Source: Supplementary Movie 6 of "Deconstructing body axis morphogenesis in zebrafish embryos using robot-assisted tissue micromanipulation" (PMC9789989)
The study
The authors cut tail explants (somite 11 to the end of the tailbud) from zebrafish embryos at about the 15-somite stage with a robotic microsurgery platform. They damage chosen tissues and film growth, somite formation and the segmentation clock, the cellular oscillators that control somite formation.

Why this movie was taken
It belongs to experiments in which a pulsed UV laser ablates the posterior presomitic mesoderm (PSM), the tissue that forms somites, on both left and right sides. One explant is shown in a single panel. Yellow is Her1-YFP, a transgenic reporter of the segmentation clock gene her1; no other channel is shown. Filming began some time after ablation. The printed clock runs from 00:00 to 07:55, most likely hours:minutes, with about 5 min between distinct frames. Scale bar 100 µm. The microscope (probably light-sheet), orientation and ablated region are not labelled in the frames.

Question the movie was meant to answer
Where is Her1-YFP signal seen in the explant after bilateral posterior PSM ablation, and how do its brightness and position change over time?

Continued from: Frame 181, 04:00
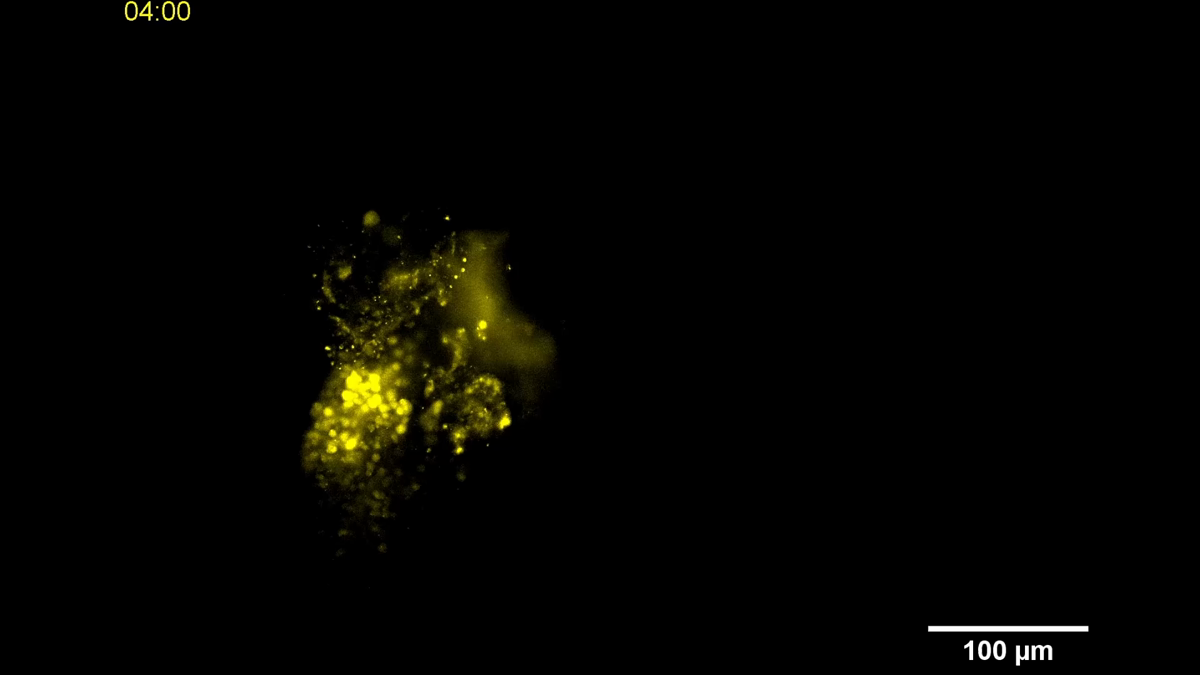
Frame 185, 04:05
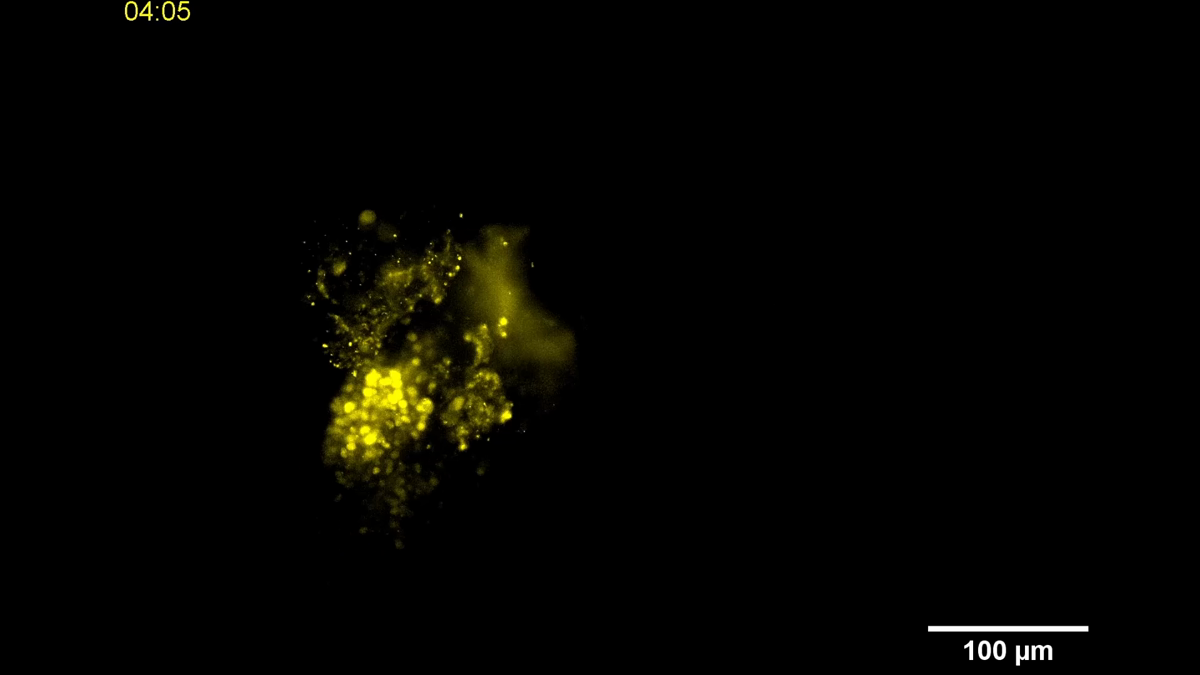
The third strong Her1 wave continues to fill the surviving PSM, merging with what remains of the second. In the band behind the inner patch, more nuclei reach intermediate or high Her1, while the patch's saturated nuclei look more separated. Nuclei at the far end stay weak. This fits renewed synthesis in the middle of the tissue as the older wave decays, but five minutes is too short to show much of either.

Movement also limits the reading. The tailbud piece and the trunk shift together by about 12 µm, while the debris clump in the gap and the specks beyond the patch barely follow. The explant has probably rolled slightly, or the debris is only loosely attached, so a few round nuclei that become distinct on the patch's inner side may simply have come into focus. Nuclei of the tailbud piece are therefore a better position reference than debris. The stump across the gap still shows no nuclear Her1.

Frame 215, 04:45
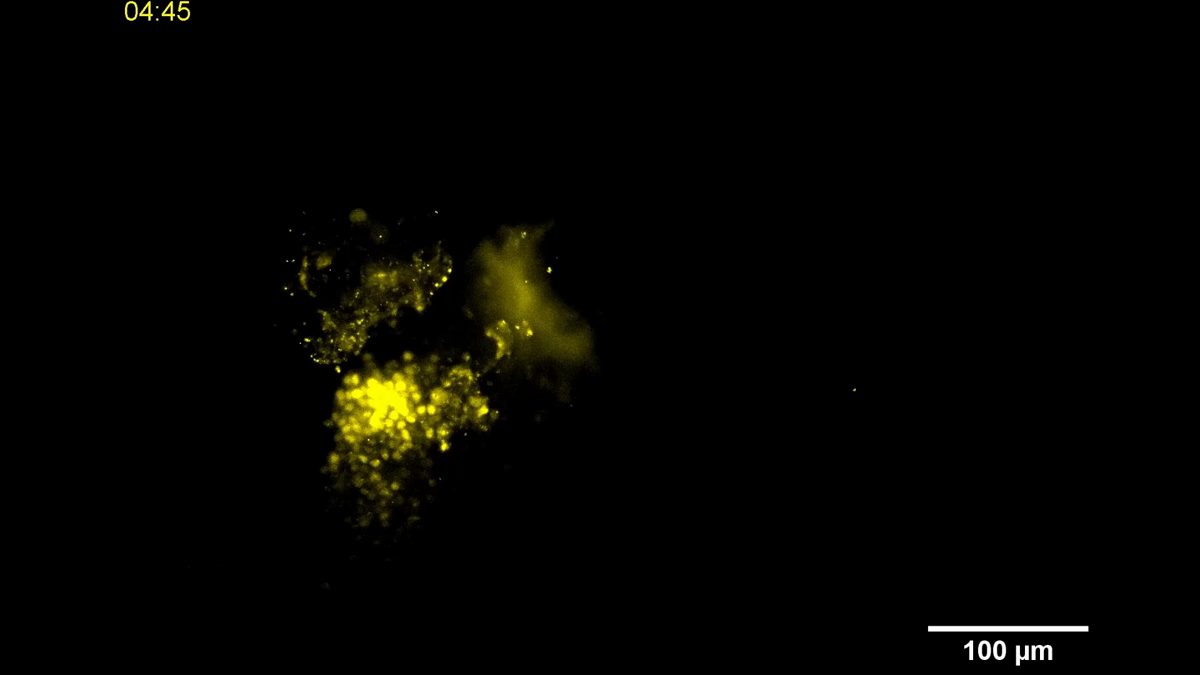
The surviving PSM now carries the third strong Her1 wave into its inner tissue and starts a fourth behind it. Outer-flank nuclei that were bright at 04:05 dim, while by 04:25 nuclei nearer the gap crowd to the display limit; by 04:45 the saturated core has shrunk to about 40 µm. Far-end nuclei thin out around 04:15, then brighten and multiply from 04:30 to 04:45. This onset, about 55 minutes after the last, fits the slow but steady clock seen so far.

The core refills without an intervening dark phase. Its saturated area had dipped by only about a quarter by 04:00 and is well above its earlier maximum by 04:30, so decay of the second wave was partial, or hidden by saturation and overlap.

Round nuclei also appear along the flank facing the debris clump. Some cells there may be expressing Her1, but the clump moves roughly 10 µm toward the PSM while the trunk edge moves away, so rearrangement or refocusing could reveal them. The stump across the gap still shows no nuclear recovery.

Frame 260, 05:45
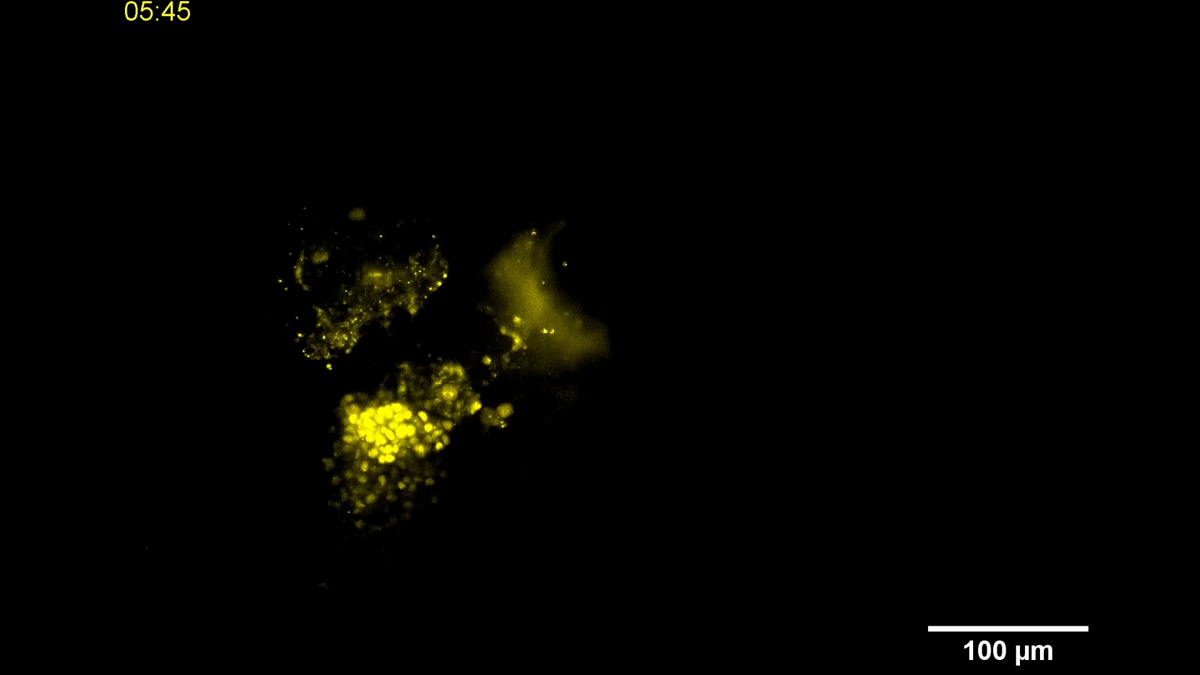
The surviving PSM carries its fourth strong Her1 wave inward and starts a fifth. From 04:45 to 05:10 far-end nuclei fade almost completely while the tissue in front of them brightens, with a saturated patch on its outer side. By 05:35–05:45 this narrows to a compact group of separate bright nuclei as weak nuclei repopulate the far end. That new onset, about an hour after the last, shows the slow clock still running roughly an hour per cycle.

The inner margin of high Her1 has moved nearly 20 µm closer to the far end, measured against the nuclei of the tailbud piece, which themselves hardly move. This strengthens the idea that the arrest zone is retreating posteriorly through a shrinking PSM, as a determination front does in embryos; in-plane drift is excluded, though tilt could still contribute.

A few rounded bodies separate from the flank facing the debris clump without clear cycling, so some signal there probably comes from shed or dying cells. The stump across the gap still shows no nuclear recovery.

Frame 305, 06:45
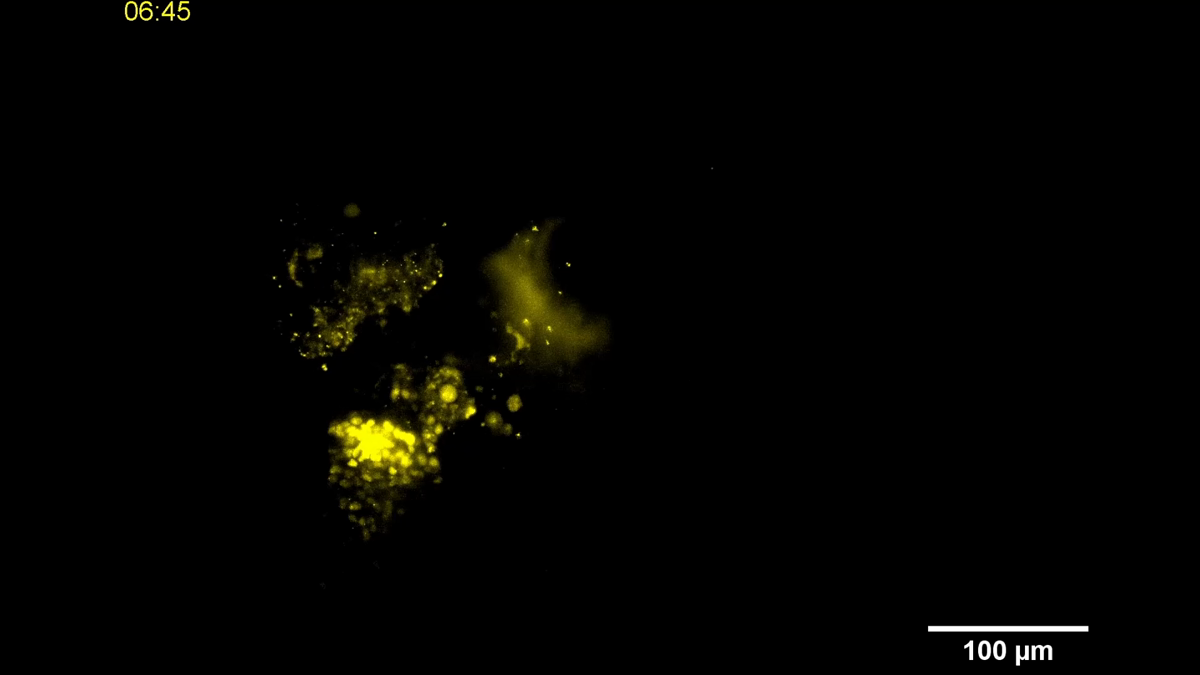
The surviving PSM passes a fifth strong Her1 wave inward, and a sixth is probably starting. Far-end nuclei go on brightening until about 06:10 and dim only afterward, reaching a trough near 06:35, while cells in front of them, especially on the outer flank, join a saturated core by about 06:15. By 06:45 the flank behind the core has dimmed, leaving a compact inner patch, and sparse weak nuclei are returning at the far end. This trough comes almost 80 minutes after the previous one, so the tailbud clock now seems slower than the 50–60 minutes of earlier cycles. The core's saturated area peaks at about the same size as in the wave before, so Her1 shows no obvious damping, though saturation limits that comparison.

The patch's inner margin has retreated a further 10 µm or so toward the far end relative to the tailbud nuclei. That fits PSM being used up faster than progenitors replace it.

On the flank facing the debris clump, one large round body slowly brightens without cycling and others drift apart, probably dying or shed cells. The stump across the gap still shows no nuclear recovery.

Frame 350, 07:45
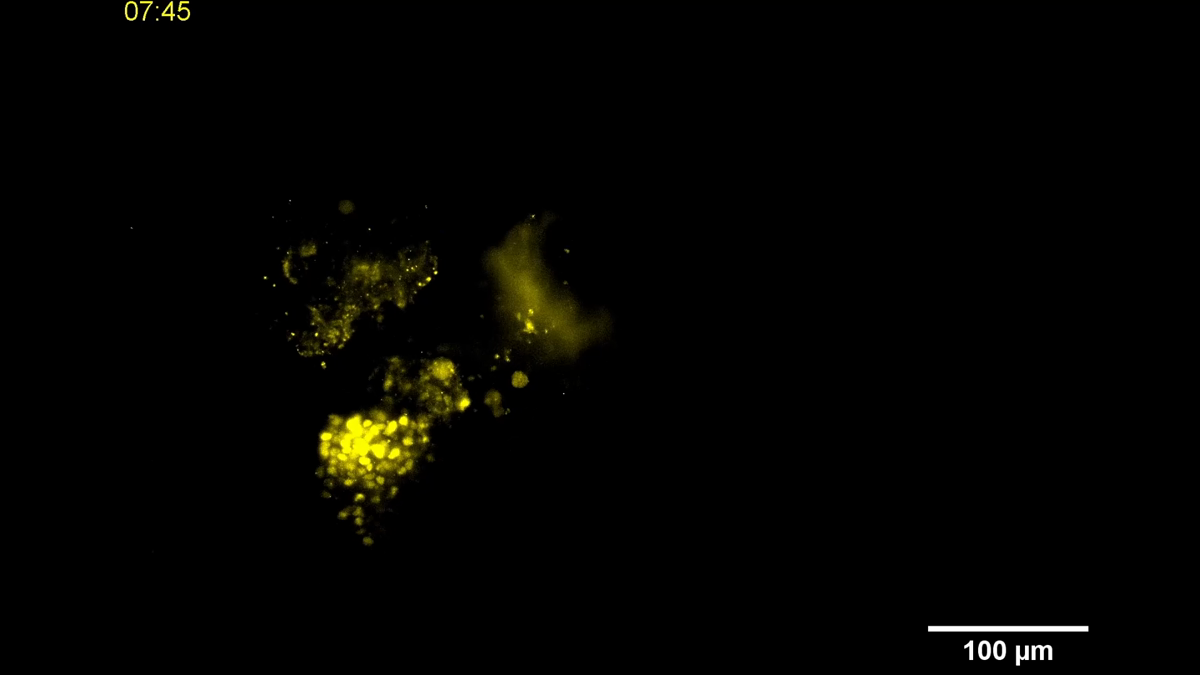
The surviving PSM carries the sixth strong Her1 wave inward, confirming the start suspected at 06:45. Far-end nuclei, especially on the outer flank, brighten from 06:55 and are highest around 07:15–07:25; by 07:35–07:45 the outermost have thinned to a sparse tail as cells in front of them reach high Her1. Meanwhile the saturated inner core loosens into separate bright nuclei around 07:10, then fills again by 07:30–07:45. Its older cells were probably degrading Her1 as the next wave arrived, so successive waves still overlap.

This far-end peak comes 70–75 minutes after the last, which supports a slowing clock. At 07:45 the domain remains broader than the compact patch of an hour earlier, and no clear seventh far-end field has formed.

The domain's inner margin looks stationary, but the tailbud nuclei themselves move about 10 µm toward the trunk over this hour. Relative to them the margin has retreated by a further 7 µm or so, a slower continuation of the earlier trend. The narrow far-end tail could mean progenitor supply is dwindling, or simply that those cells are in a trough. The stump across the gap still shows no nuclear recovery, so cycling remains confined to the tailbud piece.

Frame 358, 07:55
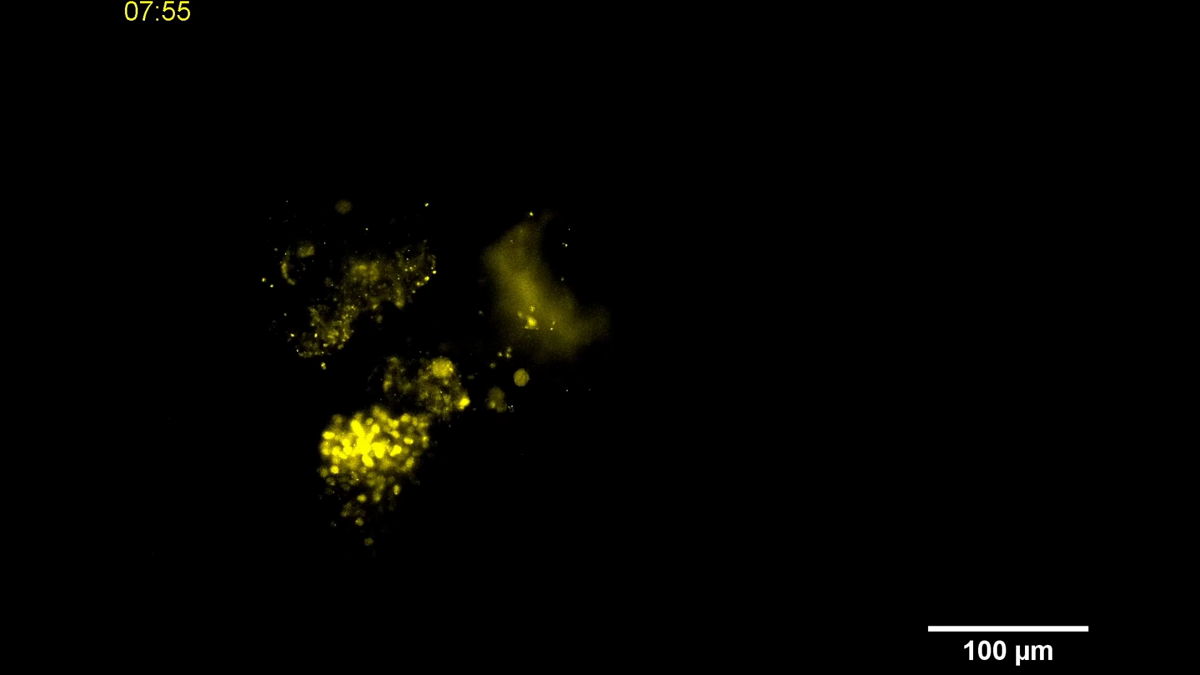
The surviving PSM is still at the late stage of its sixth strong Her1 wave, with far-end cells running down toward a trough. Over ten minutes the sparse far-end nuclei dim further, while the inner core stays near the display limit, apart from a few nuclei just behind it that weaken. Far-end cells have probably stopped making Her1 and are degrading what remains, while cells in the inner tissue, where the clock is slower, hold it longer.

No distinct seventh field has formed about 70 minutes after the last far-end onset. That fits a clock that has slowed beyond its earlier 50–60 minutes, or too few far-end cells remain in view to show the next onset; the movie ends before deciding.

After bilateral ablation, then, the PSM stump on the trunk side lost Her1 from anterior to posterior and never regained it, while the tailbud piece pulsed from the first half hour and sent strong waves toward the gap for nearly six hours. Local cycling evidently does not need the ablated tissue or continuity with the trunk PSM, though whether these cells form somites cannot be seen here.

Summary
Her1 represses its own gene and is short-lived, so PSM cells cycle between high and low Her1; phase differences between neighbours make the cycles look like travelling waves. The H2B-mCherry movie of apparently the same explant (Supplementary Movie 5) supplies the anatomy: a nucleus-poor ablated gap about 70 µm wide separates the trunk from a tailbud piece. At 00:00 a PSM stump on the trunk side of the gap holds high nuclear Her1. It goes dark from its anterior side toward the gap, almost completely by 01:30, although its nuclei remain, and Her1 never returns there. The haze that persists alongside mostly fills the gap. The tailbud piece cycles from the start: weak pulses peak at its far end near 00:20 and 01:15, then six strong ones near 02:05, 02:50, 03:55, 04:50, 06:10 and 07:20. Each strong pulse moves from the tailbud tip toward the gap, where successive waves overlap and the clock probably slows before arrest. Cycles lengthen from about 50 to 70–80 minutes. Explanting alone slows this clock, to 42.5 ± 11.4 minutes at 26 °C against 27 in embryos [PMC4803185]. By 07:55 the inner core remains bright while the far end dims, with no seventh strong onset seen.

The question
The movie largely answers this. Strong Her1-YFP starts in the trunk-side stump (00:00), is lost there by 01:30, and from about 01:45 builds up posterior to the gap, in the tailbud piece, where it persists to 07:55. There it rises at the tip and moves toward the gap; 02:10–02:50, 03:10–03:50 and 04:45–05:45 show this best. The authors' caption says signal is lost when the wave front passes the ablated region, and the directed loss fits: strongly expressing anterior-type cells run out on one side of the gap before cells on the other side reach that stage. Saturation hides the brightest levels. Without an unablated control filmed alike, the movie cannot say how much of the loss or the slow period is due to ablation.

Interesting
1. The stump loses Her1 permanently, in order from anterior to posterior, with nuclei still present. Arrest of the remaining anterior PSM as it differentiates is more likely than death, with moderate confidence. Mesp or Tbx6 reporters with a death dye would test it.

2. The clock never stopped in the tailbud piece, even while the movie is labelled as losing signal; only bright expression was missing. In cultured PSM cells peak Her1 rises and the period lengthens over successive cycles [PMC11643631], so ablation may have removed the mature, bright stage and left the dim one. Photoconverting tailbud cells before 01:00 and following them to the bright patch would test this, and blocking Notch with DAPT would test whether synchrony needs it.

3. The high-Her1 domain retreats about 40 µm toward the tailbud tip between 03:50 and 07:55, measured against the tailbud nuclei, so drift does not explain it. Arrest is probably moving posteriorly through a shrinking PSM; tilt keeps confidence moderate. Tracking nuclei in three dimensions with Tbx6 or ERK reporters would test it.

